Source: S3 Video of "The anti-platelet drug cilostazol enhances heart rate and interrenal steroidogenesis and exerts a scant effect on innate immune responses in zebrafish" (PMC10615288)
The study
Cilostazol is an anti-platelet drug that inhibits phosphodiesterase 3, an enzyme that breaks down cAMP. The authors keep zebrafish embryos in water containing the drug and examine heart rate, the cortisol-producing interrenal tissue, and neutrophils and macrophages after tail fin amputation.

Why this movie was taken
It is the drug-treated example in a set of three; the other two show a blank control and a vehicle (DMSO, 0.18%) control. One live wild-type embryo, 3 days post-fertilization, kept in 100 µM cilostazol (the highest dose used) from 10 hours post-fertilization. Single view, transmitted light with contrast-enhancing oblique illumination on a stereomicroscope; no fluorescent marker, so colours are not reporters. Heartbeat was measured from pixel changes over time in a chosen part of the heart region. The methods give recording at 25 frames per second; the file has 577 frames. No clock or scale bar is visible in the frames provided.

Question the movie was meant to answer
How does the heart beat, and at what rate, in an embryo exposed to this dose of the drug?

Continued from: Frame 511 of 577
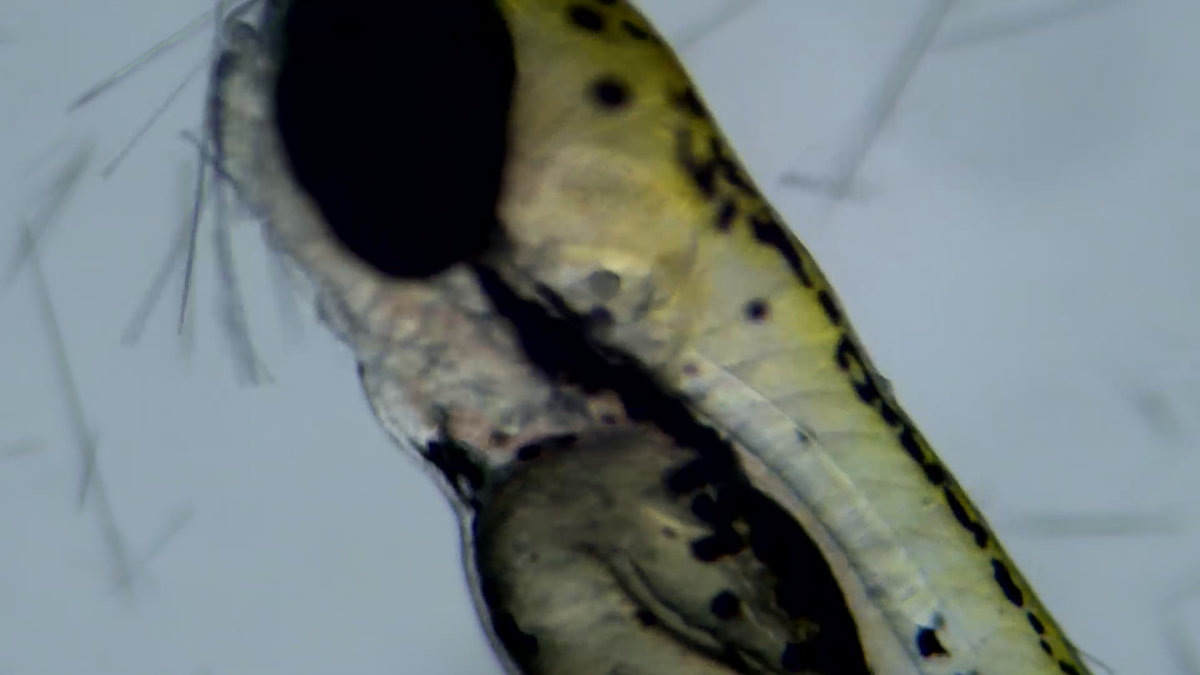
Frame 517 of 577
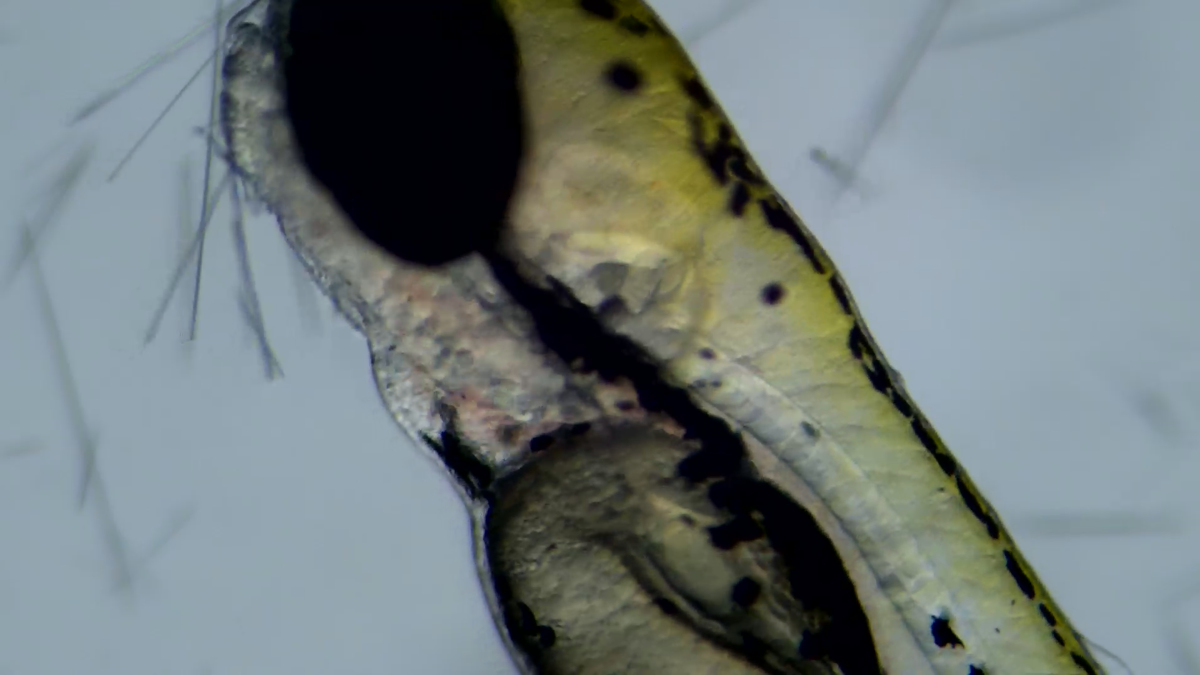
The embryo finishes its second large body movement and recovers. Head and front trunk shift a little further ventrally, then swing back dorsally and forward in ever smaller steps. That decay again suggests axial muscle relaxing while the notochord and stretched tissues recoil, although an opposing contraction could contribute. The ear and muscle segment boundaries sharpen as the body returns, and the needle beside the back keeps turning, probably in water stirred by the body or by contact with it.

The heart beats through it. Blood first lies mainly against the yolk. The throat-side ventricle then reddens and fades as yolk-side tint returns, remaining strong to the current frame. This supports reading the yolk-side tint during the roll as a loaded atrium, because the sequence continues once the roll has eased.

Atrial loading recurs about one beat later, within the four to five file frames seen before, so neither the movement nor its recovery changes the rhythm. The pace remains fast if the file runs at 25 frames per second, with playback speed the main doubt.

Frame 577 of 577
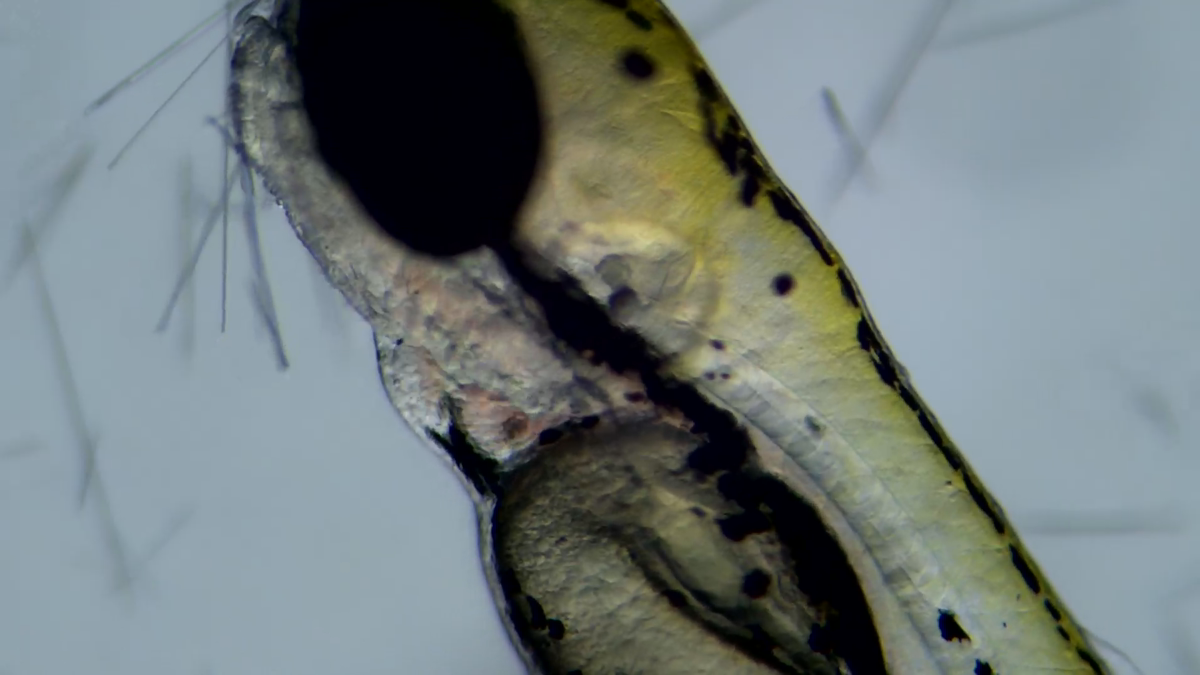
The embryo makes two more body movements of similar size, returning each time to nearly the same posture, so muscle activity remains intermittent. The head and front trunk hold still, shift ventrally and blur at mid-interval, recover, then repeat this before settling. The needle beside the back turns and swings back with the body while distant ones stay put. Axial muscle relaxation and elastic recoil probably restore the posture.

The heart keeps beating through both, for about fourteen beats: the ventricle reddens, the atrium loads, the ventricle is red again, and by the end blood lies mainly in the atrium with some pink left in the ventricle. Fillings stay four or five file frames apart to the end, the same pace as at the start and with no skipped beat, and the pericardium does not visibly swell. About 132 beats fit in the whole file.

The blank control takes about 7.2 file frames per beat and the vehicle control about 6.1, so this embryo's heart beats faster than either if all three files share one time base. A faster pacemaker is what raised cAMP would predict, but one embryo per group cannot establish it.

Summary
Blood returning through the veins fills the atrium against the yolk. Atrial contraction passes it to the ventricle nearer the throat, which ejects toward the gill arches, although the outflow itself is not visible. Pacemaker firing, delayed conduction and calcium cycling normally underlie this order; here only blood tint reports it.

The heart beats from the first frame to the last, about 132 times in 577 frames (about 23 s at 25 frames per second). Frames 27–29 and 153–155 show the atrium emptying as the ventricle reddens; frames 317–319 show the atrium refilling as the ventricle pales. There is no arrest and no visible pericardial swelling.

The body gives small jerks at frames 28, 154, 318 and 451. A large bend and roll follows at frames 479–489, then smaller movements at 508–517, 545–551 and 563–569. Axial muscle probably drives them and then relaxes. The heart keeps its pace through all of them.

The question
The atrium and ventricle fill and empty in strict alternation, and both pale strongly at every beat, so contraction, conduction and relaxation persist at this dose. The rhythm is regular: one beat takes about 4.4 file frames throughout, with fillings always four or five frames apart and no skipped beat. During the roll the next readable filling comes thirteen frames after the last, which is three beats, on schedule.

At 25 frames per second this is about 5.7 beats per second (340 per minute). The blank control needs about 7.2 frames per beat (about 3.5 per second) and the vehicle control about 6.1 (4.1 per second). This embryo's heart is therefore about 1.6 times as fast as the blank and 1.4 times as fast as the vehicle, per file frame. All three files share the same uneven spacing, as if every sixth recorded frame had been dropped, so they were probably made in the same way and the ratios are safer than the absolute rates. Both controls also exceed the roughly 171 beats per minute published for 72 hours at 27 °C (PMC13262856), so the true rates may be lower or the water warmer. A faster beat fits PDE3 inhibition raising cAMP in pacemaker cells, but there is one embryo per group and the two controls already differ from each other.

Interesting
1. Needles surround this embryo throughout, and neither control movie shows them. They are probably precipitated cilostazol, so the dissolved dose may be below 100 µM (fairly likely; stray fibres are an alternative). Identify them by Raman spectroscopy, measure dissolved drug by LC-MS, and test whether heart rate stops rising above the solubility limit.

2. PDE3 inhibition alone raised the firing of isolated rabbit pacemaker cells by only about 20%, while PDE3 and PDE4 inhibition together nearly doubled it (PMC6189467). The larger difference here might mean that PDE3 carries more of the load in the zebrafish pacemaker, that so high a dose reaches other targets, or simply that embryos differ (speculative). Compare a second PDE3 inhibitor and a PDE4 inhibitor, alone and together, and image a cAMP sensor in the heart.

3. The beat does not visibly slow, pause or speed up during or after body movements. At 3 days this could mean that nervous control of the heart is still weak, or that a pacemaker already driven by cAMP has little room to respond. Deliver controlled touches to treated and vehicle embryos and compare beat intervals before and after.

